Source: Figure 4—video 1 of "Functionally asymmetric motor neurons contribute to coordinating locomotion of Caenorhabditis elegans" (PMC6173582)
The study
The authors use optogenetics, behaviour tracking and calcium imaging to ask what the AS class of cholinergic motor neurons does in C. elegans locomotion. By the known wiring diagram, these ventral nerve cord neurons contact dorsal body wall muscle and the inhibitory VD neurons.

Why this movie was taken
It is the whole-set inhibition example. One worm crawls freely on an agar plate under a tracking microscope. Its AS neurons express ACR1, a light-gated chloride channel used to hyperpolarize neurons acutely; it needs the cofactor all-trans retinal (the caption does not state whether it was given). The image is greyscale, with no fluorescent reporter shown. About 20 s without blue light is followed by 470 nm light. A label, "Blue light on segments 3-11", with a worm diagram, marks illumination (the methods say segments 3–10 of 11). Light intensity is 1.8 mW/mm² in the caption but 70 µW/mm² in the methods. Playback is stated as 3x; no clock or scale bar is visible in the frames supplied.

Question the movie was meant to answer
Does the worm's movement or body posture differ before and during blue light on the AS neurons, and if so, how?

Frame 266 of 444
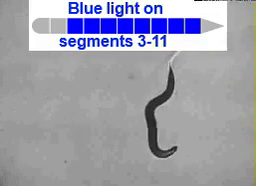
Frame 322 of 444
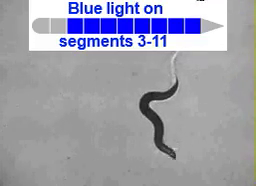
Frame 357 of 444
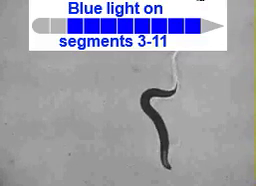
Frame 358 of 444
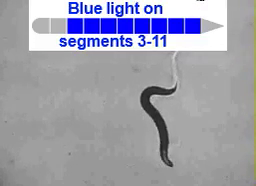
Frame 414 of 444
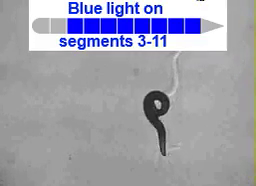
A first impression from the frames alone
Head oscillates fast and shallow once the trunk wave has failed. Seen: after the hook releases, the head swings about every 12-13 frames, against 22-24 just before light. Most swings are smaller, and they fade in the front third while the mid-body bend stays put. Inference: the head oscillator may normally be slowed by trunk load or by feedback from lit motor neurons, so silencing AS cells exposes a faster intrinsic head rhythm. Foraging-type nose movements during a stall could look similar.

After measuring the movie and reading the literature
Brief quick head swings when body stalls
In one of four worms whose nerve-cord AS neurons were silenced by light, the head made a single short, slowing run of quick shallow swings after the body wave had stalled; this resembles the already described head casts more than a newly exposed faster head rhythm, but its cause was not tested.

No retinal-free lit movie or recording of head neurons is available, so neither the cause of these swings nor a link to AS silencing could be tested. What follows rests on one run in 1 of 4 ACR1 worms.

A crawling worm passes each head bend down its body as a wave. Before light this animal's head bent once every 18-27 frames, swinging 126-188 degrees. Under light the trunk wave stalled within about ten frames. If the trunk normally slows the head, the head should have sped up then. Instead its next cycle took 25 frames at about half the swing, and it then froze in a deep hook for about 55 frames.

Quick swings came only after the hook let go. They are visible by eye and measure 43-76 degrees against about 1 degree of noise. Half-cycles run 5, 4, 7, 8, 12, so '12-13 frames' averages a cycle of 9 and one of 15 in a slowing run. The nose moves at its usual rate, and movement fades before mid-body. The mid-body bend creeps tailward.

By one rule for quick, sign-reversing swings, this run scores four in a row. The other three ACR1 worms score runs of two, none and none; before light all four worms score 0 of 57 half-cycles. Light did not raise fast head power in the 3-4 or 5-6 worm. A lit ChR2 worm, which did not stall, kept a regular head rhythm.

In the source paper's cohort of 37, head movement falls under light, though less than trunk movement. Its measure blends speed and size of bends. The author response images plot only length and speed.

The nearest known behaviour, in PMC7014571, is the head cast: about one per second, driven by SMD neurons, ending before mid-body, commoner when the wave is slow, and increased by silencing nerve-cord cholinergic neurons including AS. Rate and reach match; here the rate is inferred from the stated 20 s. Three things do not fit well: the slowest worm made no quick swings (0 of 14), these swings cross zero whereas head casts lean to one side, and they followed a hook. I therefore give head casts about 50% and a rebound from the hook about 25%. A freed faster oscillator, about 12%, is weakened by its late start and slowing, and by PMC5780042, where decoupling the neck lowered head frequency.

Seen: one short fast run. Untested: cause, neurons, generality.

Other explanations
1. Rebound or release transient after the held hook: about 25%. For: the run starts at release and decays, and no other worm had such a hook-and-train. Against: one event only, so the link in time cannot be tested. 2. Intrinsic head oscillator speeds up when trunk load or feedback is lost (the reader's reading): about 12%. Against: the trunk wave fails from about frame 215, yet the next head cycle takes 25 frames and the head then stops for about 55; the fast run slows while the trunk stays stalled; 0 of 3 other ACR1 worms have the train; PMC5780042 found LOWER head frequency on decoupling the neck. For: smaller bends at unchanged nose rate would fit a rate-limited oscillator, and the 3-4 worm's median half-cycle falls slightly, 14 to 12. 3. Reaction to blue light, or search on stalling, unrelated to AS: about 11%. The lit ChR2 worm kept half-cycles of about 12 file frames with small ripples and no stall, but it differs in tool and state; no retinal-free lit movie exists. 4. Tracking or frame artefact: under 2%; plain by eye.

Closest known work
PMC7014571 (opened in passages) is nearest: ~1 Hz head casts ending before mid-body, inverse to crawling-wave speed; HisCl silencing of AS, DA, DB, VA and VB together increases them and slows propagated bends. Same: rate, reach, stalled or slow wave, AS among the silenced. Differs: chronic silencing of many classes, many animals; here acute, AS only, one worm, zero-crossing swings after a hook. Left as possibly new: AS alone, acutely. PMC5780042 (opened in passages): head and tail can run at different rates; neck inhibition lowers head frequency; AS not investigated. PMC8560089 (opened in passages): threshold oscillator model; no such test. PMC6325537 (opened in passages): RIA and head bending; not this.

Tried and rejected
One tracing run returned nothing, redone per movie. Spectral peak of the whole lit epoch is useless in the main movie (171 frames, hook-dominated); extrema used instead. Whole lit time in the main worm: mean half-cycle 16.0 v 10.5, but median 11 v 10; the mean is driven by the hook. Other lit worms, mean half-cycle before to lit: 5-6, 11.6 to 12.7; 9-10, 21.5 to 24.5; 3-4, 13.4 to 12.5. Without the sign-reversal rule, short half-cycles occur before light in 3 of 4 worms (1 of 18, 2 of 14, 3 of 17, 0 of 8); I first offered these as pre-light head casts and withdraw that.

